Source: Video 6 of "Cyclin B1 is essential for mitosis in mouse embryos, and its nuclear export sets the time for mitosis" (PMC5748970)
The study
The authors culture and film preimplantation mouse embryos from crosses of Cyclin B1 +/− mice, genotype each embryo by PCR afterwards, and ask what Cyclin B1 and its location in the cell do in the cell cycle.

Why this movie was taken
It compares the cell cycles of a wild-type embryo (top row, +/+) and a Cyclin B1-null embryo (bottom row, −/−). Zygotes were injected with mRNA for red fluorescent PCNA, a replication protein. Left: PCNA fluorescence, shown in grey; right: transmitted light. PCNA forms bright foci in nuclei in S phase (many small ones early, fewer and bigger ones later), is even across the nucleus in G1 and G2, and leaves the nuclear region when the nuclear envelope breaks down. Spinning-disk confocal, 63× objective. The printed clock (hours:minutes) runs from 00:00 to 44:40, about 10 min per distinct frame; the file repeats frames. No scale bar is visible in the first and last frames.

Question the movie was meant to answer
Which cell cycle phases do the nuclei of each embryo pass through, and when, as judged by the PCNA pattern?

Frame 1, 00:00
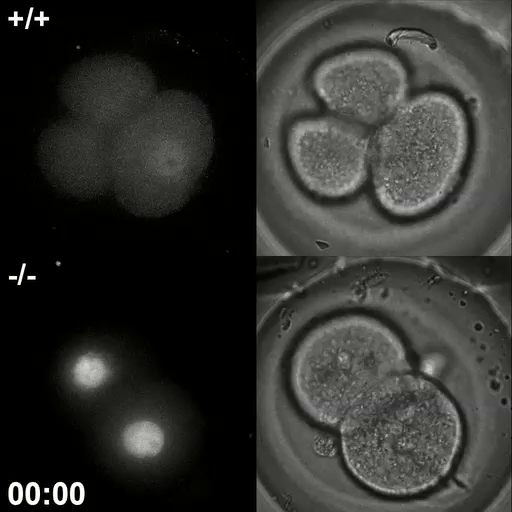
These are two preimplantation embryos inside their zonae pellucidae, dividing by cleavage without growing between divisions. In each blastomere, PCNA is imported into the interphase nucleus and loads onto replicating DNA in S phase, then spills into the cytoplasm when the envelope breaks down. In mitosis generally, Cyclin B1 activates Cdk1 to drive entry, and its destruction permits exit. The experiment asks how far blastomeres can cycle without the gene. The null embryo has evidently completed its first division, probably on Cyclin B1 supplied by its heterozygous mother's egg, and that store should dwindle.

The wild-type embryo is caught between two and four cells. One blastomere has already divided, giving two smaller daughters whose PCNA is still spread through the cytoplasm, so their nuclei have probably not yet reformed and resumed import. Its larger sister appears to be entering mitosis: PCNA fills the cell, leaving only a faint halo around a small dark area, probably nuclear PCNA still dispersing as the envelope breaks down.

The null embryo has two blastomeres, each with an intact interphase nucleus that concentrates PCNA. The signal is nearly even, with slight graininess and no distinct foci, which fits G2 better than mid or late S phase, though one frame cannot rule out G1 or very early S.

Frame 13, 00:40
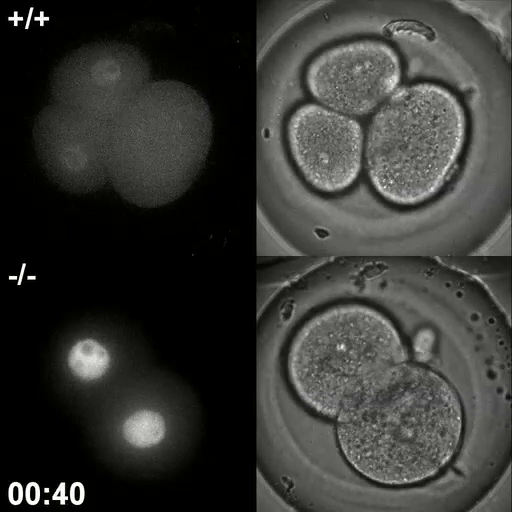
The two wild-type daughters have left mitosis and are rebuilding their nuclei. With Cdk1 activity presumably low after Cyclin B1 destruction, envelopes reseal around the chromosomes and import resumes: PCNA starts to gather faintly at 00:30 and by 00:40 forms a small ring in each daughter. The dark centre is probably a nucleolar precursor body excluding PCNA, since a small round body now appears there in transmitted light. These nuclei are far dimmer than the null ones, as expected so early in import, and show no replication foci yet.

Their larger sister lags behind. Its PCNA halo vanished by 00:10 and has not returned, which supports recent envelope breakdown. The cell is still undivided, probably in mitosis.

Both null nuclei stay intact and nearly even, one now with a clear PCNA-free hole, probably a nucleolus. This still fits G2, with no mitotic entry.

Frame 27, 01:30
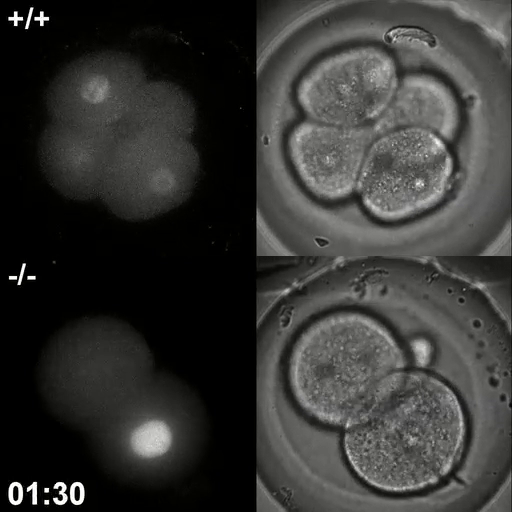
One null blastomere has now entered mitosis. Its nucleus still holds PCNA at 01:20, somewhat mottled, perhaps by condensing chromosomes. By 01:30 the nuclear signal is gone and the whole cytoplasm is brighter, so the envelope broke down within about ten minutes rather than the nucleus slipping out of focus. That supports the G2 reading for this cell. Enough Cdk1 activity was reached without the embryo's own Cyclin B1 gene, possibly through leftover maternal protein or other cyclins such as B2 or A2; the movie cannot separate these. Its sister remains in interphase.

The wild-type laggard was indeed in mitosis: it furrows at 00:50 and is two cells by 01:00, making four. If its envelope broke down around 00:00–00:10, breakdown to furrowing took roughly 40–50 minutes, a yardstick for the null cell. One new daughter is importing PCNA into a small ring by 01:30; the other shows no nucleus yet, perhaps because it lies out of focus. One older daughter's nucleus keeps filling.

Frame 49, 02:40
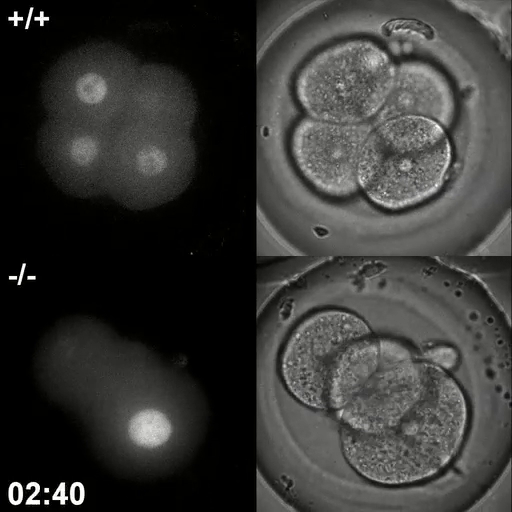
The null blastomere that broke down its envelope has now completed mitosis. It stays round and undivided through 02:10 and is two smaller cells at 02:20, so the embryo has three. Envelope breakdown to division therefore took about 50 minutes, close to the 40–50 minutes of the wild-type cell, so mitosis itself shows no delay here, although this is one cell of each genotype. Whatever drove Cdk1 was enough for both entry and exit, still consistent with leftover maternal Cyclin B1 or other cyclins. Neither daughter shows nuclear PCNA yet, as expected so soon after division. The sister keeps its bright, intact nucleus and has not entered mitosis.

The wild-type blastomeres are restocking their nuclei: three now concentrate PCNA around nucleolus-like holes. Slight mottling could be early replication, but no clear foci persist. The fourth cell now shows a round, nucleolus-like body in transmitted light, supporting the idea that its nucleus had simply been out of focus.

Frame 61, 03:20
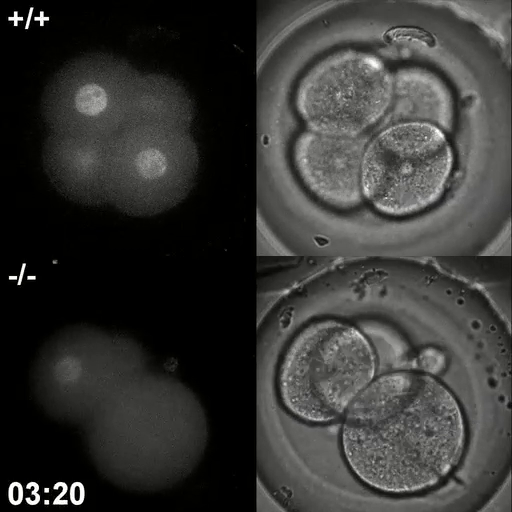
The second null blastomere has now entered mitosis, about 90 minutes after its sister. Its nucleus is still bright and full at 02:50. By 03:00 it is gone, the PCNA is spread evenly through a brighter cytoplasm, and the nucleolus-like body has vanished in transmitted light, so this is envelope breakdown rather than focus drift. The cell is rounder and undivided at 03:20. Both null blastomeres have therefore reached enough Cdk1 activity to enter, with the same candidates as before: residual maternal Cyclin B1 or other cyclins.

One daughter of the first null division is rebuilding its nucleus. Import is faintly visible from 02:50 and forms a small ring by 03:20, on roughly the wild-type schedule after division. The other shows no nucleus yet, perhaps because it lies at another depth.

Two wild-type nuclei keep gaining PCNA, finely mottled but without distinct foci, so G1 or early S remains open. A third blurs, probably from defocus, since its cytoplasm does not brighten and its nucleolus-like body persists.

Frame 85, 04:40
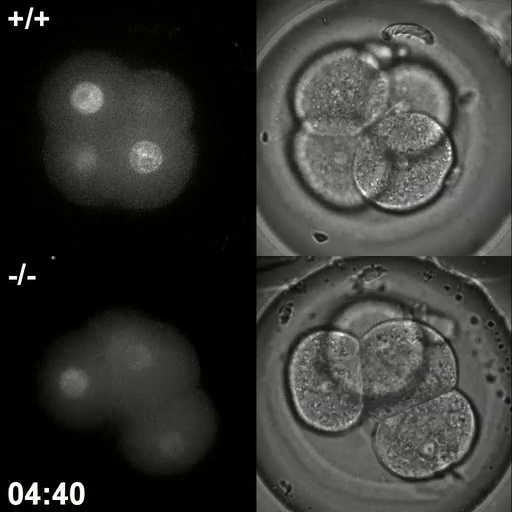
The second null blastomere has now completed mitosis too, bringing the null embryo to four cells. It is still one round cell at 03:30, elongates by 03:40 and is two cells at 03:50, about 50 minutes after envelope breakdown. That matches both its sister's passage and the wild-type 40–50 minutes, so neither null cell shows a mitotic delay. Both therefore entered and left mitosis on a normal schedule without their own Cyclin B1 gene, still possibly on maternal protein or other cyclins.

Its lower daughter is rebuilding a nucleus: faint PCNA gathers by 04:40, alongside a nucleolus-like body in transmitted light. Another faint nucleus appears where cells overlap, so I cannot assign it to one. The older daughter's nucleus keeps filling, without distinct foci.

In the wild type, one nucleus has turned coarsely granular since about 04:10, with bright PCNA at its rim and centre by 04:40. This is probably replication under way, the first convincing S-phase pattern. The other bright nucleus remains more even.

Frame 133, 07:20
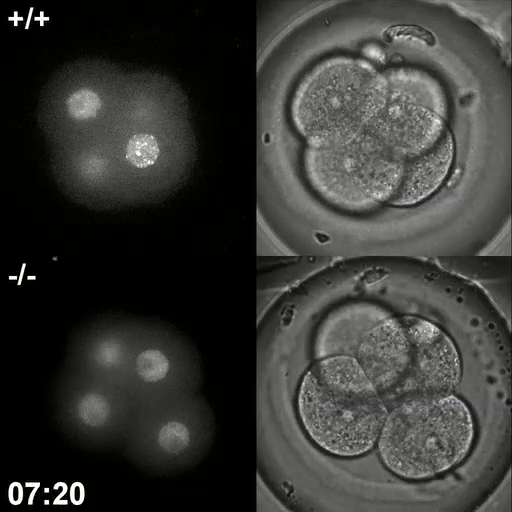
The wild-type blastomere in S phase is now deep into replication. Its PCNA coarsened steadily from 05:30 into discrete bright foci, and by 07:20 these stud the whole nucleus, with larger clumps near its centre. Each focus marks clustered replication forks holding PCNA clamps on DNA, which confirms the earlier S-phase call. The larger clumps suggest mid-to-late S phase, perhaps as heterochromatin replicates. A second wild-type nucleus shows milder mottling, probably also replicating but slightly out of focus; the other two are too blurred to stage.

All four null blastomeres have now rebuilt nuclei and restored PCNA import. The two just emerging at 04:40 filled by about 06:30, and a fourth came into view as a blur, perhaps partly because the cells repacked. The sharper nuclei are finely mottled without distinct foci, so G1 or early S fits. They divided two to four hours after the older wild-type cells, so trailing them is no evidence of delay.

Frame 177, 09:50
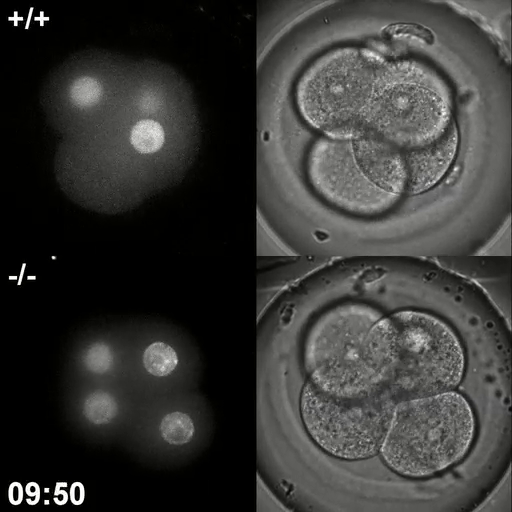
The wild-type embryo is finishing replication, and one blastomere has now entered its next mitosis. The nucleus studded with foci at 07:20 keeps only a few at 07:40 and is nearly even by 07:50, so its clamps have mostly left the DNA and it has entered G2. The upper-left nucleus gathers one or two large foci at its edge at 07:50–08:10, a late-S pattern, then evens out by 08:30. This confirms that its earlier mottling was replication.

The lower-left blastomere, too blurred to stage, keeps its nuclear PCNA until 09:30 and has lost it by 09:40. By 09:50 its nucleolus-like body is gone as well, PCNA fills its cytoplasm evenly, and the cell has rounded away from its neighbours. Envelope breakdown explains this better than defocus alone, with Cyclin B1–Cdk1 the likely driver.

In the null embryo, the two sharper nuclei have become coarsely granular, one with bright foci at its rim by 09:50. They are therefore replicating, roughly six to seven hours after division, an age close to that of the wild-type cells showing foci. Losing the gene has not visibly blocked S phase.

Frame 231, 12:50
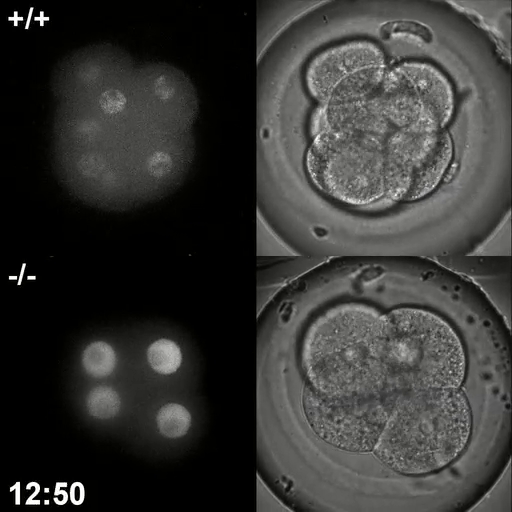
The wild-type embryo has now carried all its four-cell blastomeres into and through mitosis. The sharp nucleus that lost its foci by 07:50 releases its PCNA at 10:10 and is gone by 10:20, as is a blurred neighbour, so its G2 lasted about 2 hours 20 minutes. The upper-left nucleus persists at 10:50 and is gone by 11:00. The blastomeres cleave between about 10:30 and 11:40, so the embryo is at or near eight cells, though overlap prevents an exact count. Cyclin B1–Cdk1 activation and then Cyclin B1 destruction presumably drove this round. Faint nuclei reappear from about 11:40, and at least five are visible at 12:50. Their granular PCNA may mark early S phase after a short G1, or uneven filling around nucleolar bodies.

The null embryo has meanwhile completed replication in its two clearest nuclei. Large foci, a late-S pattern, disappear from the lower-right nucleus by 11:50 and the upper-right by 12:10, leaving even, bright PCNA: G2. The other two also look even but are harder to stage. With wild-type G2 lasting over two hours, an hour here is not yet a delay.

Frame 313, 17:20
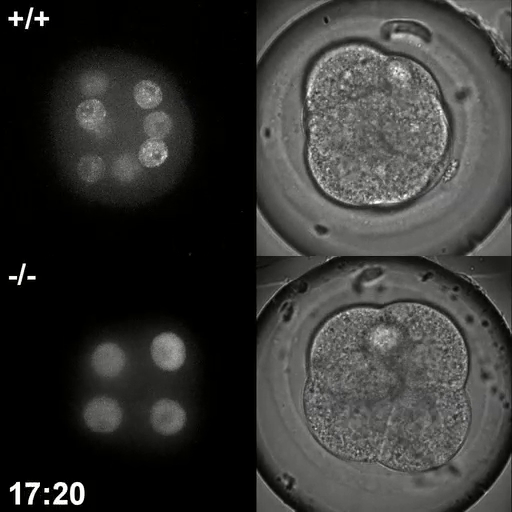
The null blastomeres are now held in G2 well beyond the wild-type schedule. All four nuclei keep even PCNA with no replication foci and no envelope breakdown. The two clearest have been in G2 for about five hours, against about two and a half for the wild-type four-cell nuclei. Their four-cell interphase has lasted over 13 hours, while wild-type cells completed theirs in about 9 to 11. Probably maternal Cyclin B1 has run down and other cyclins cannot trigger mitosis alone, although the movie does not measure either.

The wild-type embryo is compacting: its blastomeres flatten together and their outlines merge between about 13:40 and 16:00, probably through E-cadherin adhesion and cortical contractility, as known at the eight-cell stage. About eight nuclei are discernible, and the sharper ones develop discrete PCNA foci, supporting early S at 12:50 and continuing replication now.

The null cells also flatten, with shallower clefts between them, perhaps because adhesion follows a developmental timer rather than division count. In myosin-mutant embryos that fail cytokinesis, morphogenesis likewise keeps its timing despite reduced cell number (PMC8096435).

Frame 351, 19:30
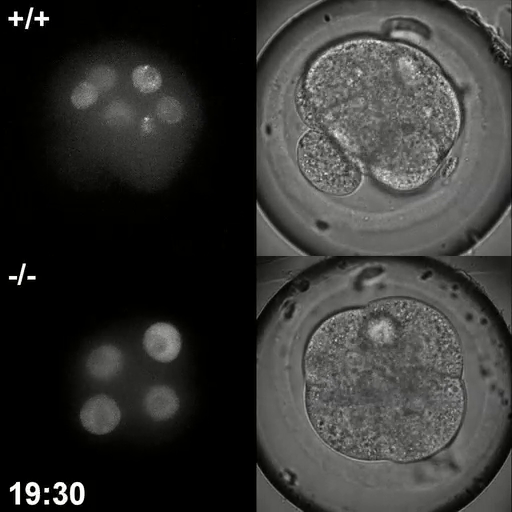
Two wild-type blastomeres have now entered their next mitosis, the first eight-cell blastomeres to do so. Both had dim, nearly even nuclei that fit G2 and were still present at 18:40; one is gone by 18:50 and the other by 19:00. Their PCNA is then diffuse in that part of the embryo, and the two cells bulge from the compacted mass as each nucleus is lost, one nearly free by 19:30. Losing nuclear signal while rounding points to envelope breakdown rather than defocus; mitotic cortical tension probably overcomes cell–cell adhesion locally. Neighbours remain flattened, so the embryo cycles asynchronously. The sharper nuclei gathered fewer, larger foci, a mid-to-late S pattern. One shrinks abruptly to a small focus-bearing patch at 19:20, probably because the embryo shifted and the section now grazes its edge.

The null nuclei are still in G2, even and unbroken. The two nuclei whose S phase was seen to end have stayed there over seven hours, and the larger of them has gained roughly a quarter in cross-section since then, as if import and growth continue without division. The block now lies specifically before mitotic entry, strengthening the Cyclin B1-depletion explanation.

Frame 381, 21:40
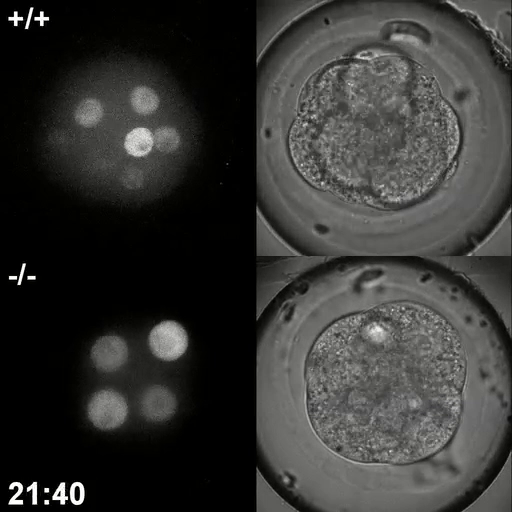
The wild-type embryo is leaving its first eight-cell mitoses. The bulging blastomere is drawn back against the mass from 20:10 and its outline merges by about 21:00, as expected when mitotic cortical tension falls and adhesion wins again. A small PCNA ring appears in the mitotic region, faint from about 20:00 and clearer by 20:30, about 70–100 minutes after the signal dispersed, so at least one daughter nucleus is probably re-forming. I cannot see the cleavage clearly.

Neighbouring blastomeres finish S phase: the sharpest nucleus loses its foci by about 19:50–20:00, so it enters G2. The small patch loses its foci and fades by 20:20, through the end of replication, drift out of the section, or both. The clock jumps from 21:00 to 21:40; the bright nucleus seen after the jump is at the patch's former position and was probably brought into focus as the embryo reorganised. One upper-left nucleus is missing from 21:00, which could be mitosis or the same shift.

The null nuclei remain intact and even, the two with observed S-phase exit now over nine hours in G2; a third has come into sharper focus. Without new foci, they show no sign of starting another S phase, so the arrest holds while wild-type cells complete G2 and divide.

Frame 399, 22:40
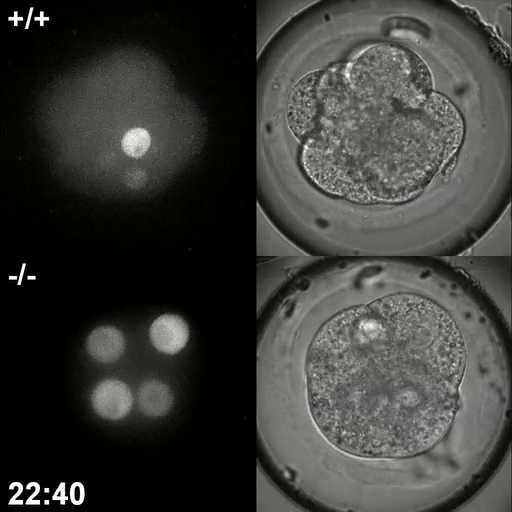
More of the wild-type embryo's eight-cell blastomeres now enter mitosis, three in close succession. The two upper nuclei stay intact at 22:10 but are gone by 22:20, while the cytoplasm around them brightens. The dim nucleus at the right follows between 22:30 and 22:40. Blastomeres round out of the compacted mass at the same time, reopening clefts, so envelope breakdown fits better than defocus. The nucleus that lost its foci around 20:00 is one of these, so its G2 lasted a little over two hours, matching the four-cell estimate. Two nuclei remain intact: the dim lower one is the daughter re-forming since about 20:00, while the other is far brighter and without foci, so late G2 fits it better than recent division.

The null nuclei do not change: all four stay even and unbroken, and the two with observed S-phase exit are past ten hours in G2, at least four times the wild-type estimate. Their cells also stay flattened, without mitotic rounding. Their nuclei are larger than the wild-type ones, which may reflect undivided, larger cells as much as prolonged import.

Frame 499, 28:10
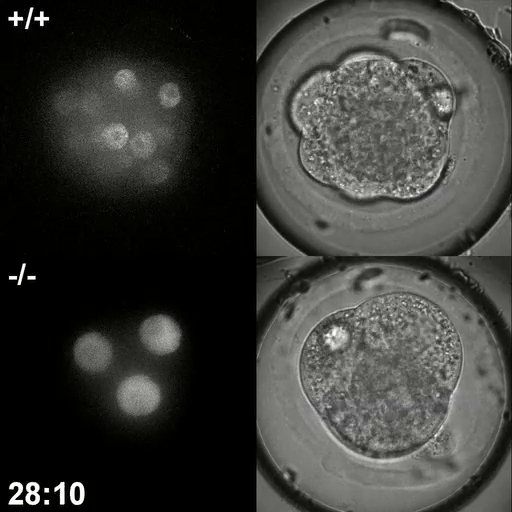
The wild-type embryo has now finished its eight-cell divisions and entered the next S phase. The bright nucleus is intact at 23:30 and gone at 23:40, leaving PCNA diffuse almost everywhere, so it was probably in late G2. Small, dim nuclei reappear from about 24:00, with at least six by 25:20. By 26:20–28:10 the sharper ones are granular with brighter clumps, probably replicating after a short G1. Overlap prevents a count, but the embryo is presumably near 16 cells. As mitosis ends, the rounded blastomeres flatten together again.

The null embryo remains arrested before mitosis. Three nuclei stay large, even and intact. One of them is the upper-right nucleus whose S phase ended by 12:10, now about 16 hours in G2. The other nucleus timed in this way, at the lower right, gradually slides behind its brighter neighbour and is hidden by 28:10; without cytoplasmic brightening or cell rounding, overlap or defocus is likelier than envelope breakdown. No replication foci appear, so skipped mitosis has not visibly led to re-replication. Presumably the other cyclins still cannot bring Cdk1 to its entry threshold.

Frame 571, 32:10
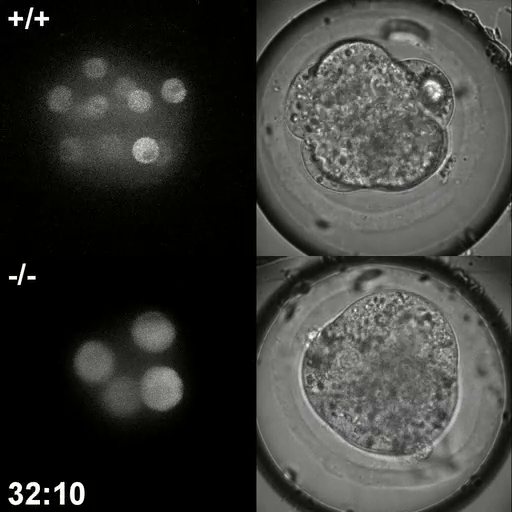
The wild-type embryo is working through S phase after the eight-cell divisions, and its cells are out of step. Two nuclei lie side by side near the centre. The dimmer one gathers PCNA into a few large foci at 28:50–29:30, a mid-to-late S pattern; its foci then fade by about 31:00 while it sinks beneath its brighter neighbour, so the end of S phase cannot be separated from loss of focus. The brighter one stays finely granular to even throughout and could be in G1, early S or G2. The upper-right nucleus carries a bright crescent at its rim from about 31:00, perhaps late replication. About nine nuclei are discernible, some blurred, which fits more than eight cells. I see no clear envelope breakdown; nuclei shift as the blastomeres repack, so changing brightness is partly a matter of depth.

The null embryo stays arrested. Its fourth nucleus re-emerges on the other side of its neighbour by 30:00, intact, confirming that it had only been hidden. All four remain large and even, the two with observed S-phase exit about 20 hours in G2, still without new foci. The null cells meanwhile flatten further, their last obvious cleft smoothing out, so compaction apparently proceeds without division, supporting the developmental-timer idea.

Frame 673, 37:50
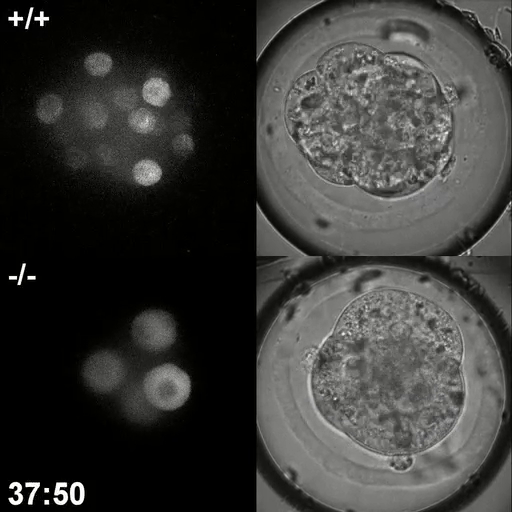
The wild-type embryo appears to stay in a long, asynchronous interphase. The two brightest nuclei and the central one can be followed at ten-minute intervals without envelope breakdown. The brightest nucleus near the centre at 30:50 is now the lower bright one, still without large foci. The central nucleus, a different one, gathers bright PCNA clumps by 37:50, and a small nucleus at the right edge shows a bright patch at 36:00, so late replication is probably still under way in some cells. About ten nuclei are discernible; those newly in view probably reached the focal plane as blastomeres repacked.

The null nuclei remain in G2, the two with observed S-phase exit for about 26 hours, without replication foci or envelope breakdown. The brightest nucleus, which was too blurred early on to time its S phase, develops a central PCNA-free hole from about 35:30, probably a nucleolus entering the optical section or enlarging during arrest. Shallow clefts reopen by 37:50, so flattening is not permanent; with all nuclei intact, mitotic rounding is an unlikely cause.

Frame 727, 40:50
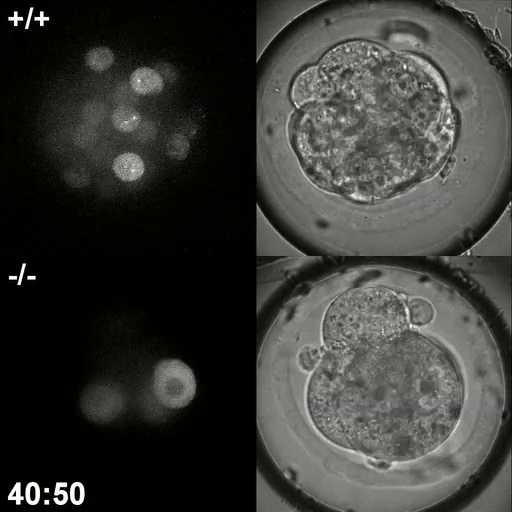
One arrested null blastomere has now lost its nuclear compartment after about 27 hours in G2. Its upper nucleus is intact at 39:20 and gone at 39:30, leaving a weak haze through the whole cell, so the PCNA spilled out within ten minutes and the envelope broke down or ruptured. Cell rounding comes much later: the cell stays flattened until 40:40 and only at 40:50 pulls away from its neighbours, with a rounded body beside it. In the wild type, rounding accompanied breakdown. Other cyclins may finally have brought Cdk1 to threshold, but the delayed rounding and the blebbing or fragmentation suggested by the rounded body also fit a dying cell losing nuclear integrity. Division, if it follows, would favour mitosis. The other three nuclei persist, two of them blurred, without replication foci, so the arrest is no longer uniform.

In the wild type, the left nucleus disappears between 39:50 and 40:10, leaving diffuse PCNA, and clefts deepen there by 40:40: probably mitotic entry. Two bright nuclei gain discrete large foci while the central one keeps its clumps, which fits late S and continued asynchrony.

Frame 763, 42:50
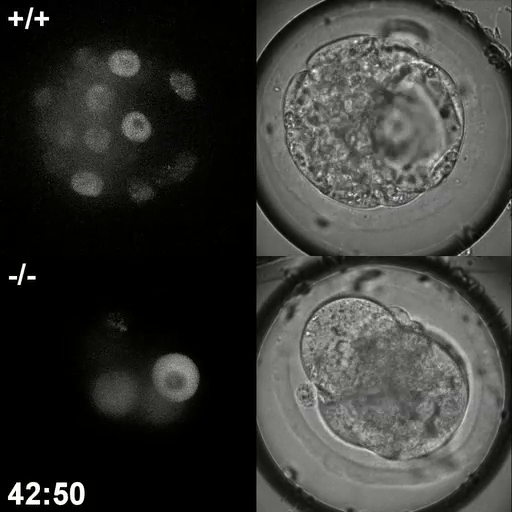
The wild-type embryo has begun to cavitate, becoming a blastocyst. Small clear spaces appear among the cells from about 41:10 and merge by about 41:50–42:10 into one growing cavity. As known from other work, outer trophectoderm cells seal their junctions and pump sodium, drawing water inward. Nuclei beside the cavity are displaced and some flatten against the embryo's edge. Replication is also ending: the upper bright nucleus loses its foci by 41:30 and the lower one by 42:50, probably entering G2. In the left mitotic region, clefts close and faint nuclei appear, perhaps new daughters.

The null embryo forms no cavity. Its rounded blastomere remains undivided more than three hours after losing its nucleus, then settles back against its neighbours by 42:50. A small, ragged cluster of PCNA emerges inside it from 42:20, perhaps fragmented nuclei re-forming after mitotic exit without cytokinesis, although degeneration remains possible. The visible lack of division weakens the case for a successful mitosis. The other three nuclei remain intact, without foci, still fitting prolonged G2.

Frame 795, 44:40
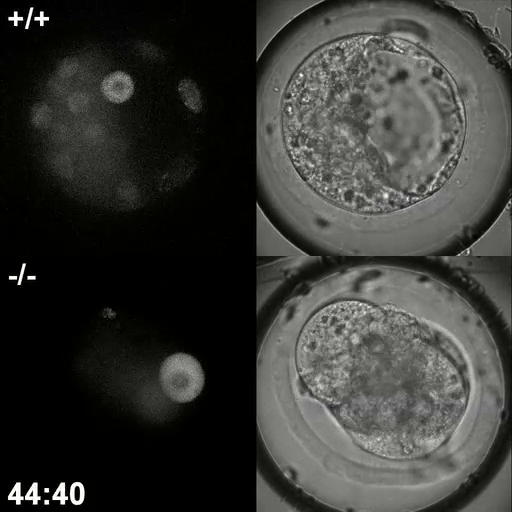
The wild-type embryo is expanding its blastocyst cavity: the fluid space now fills much of one side, the remaining cells are massed opposite, and outer clefts have smoothed into a taut, round outline, as expected of a sealed, pumping trophectoderm. The central bright nucleus, and a dimmer one close to it, vanish together between 43:00 and 43:10 while neighbouring nuclei keep their sharpness, so entry into mitosis fits better than a shift of focus; for the bright nucleus, G2 would have lasted about an hour and a half. The surrounding PCNA does not clearly brighten, so this stays probable only. The lower-left nucleus fades more gradually from 43:40, which the moving cells could explain. The upper nucleus stays even, consistent with G2.

In the null embryo, the ragged PCNA cluster brightens until about 43:30, then contracts into a small compact clump without rebuilding a normal nucleus, which strengthens the case for nuclear fragmentation, though failed mitosis could precede it. The blurred neighbouring nucleus dissolves into haze between 44:20 and 44:40, either late envelope breakdown or defocus. One nucleus remains large and intact, probably more than 30 hours into G2, and no cavity has formed.

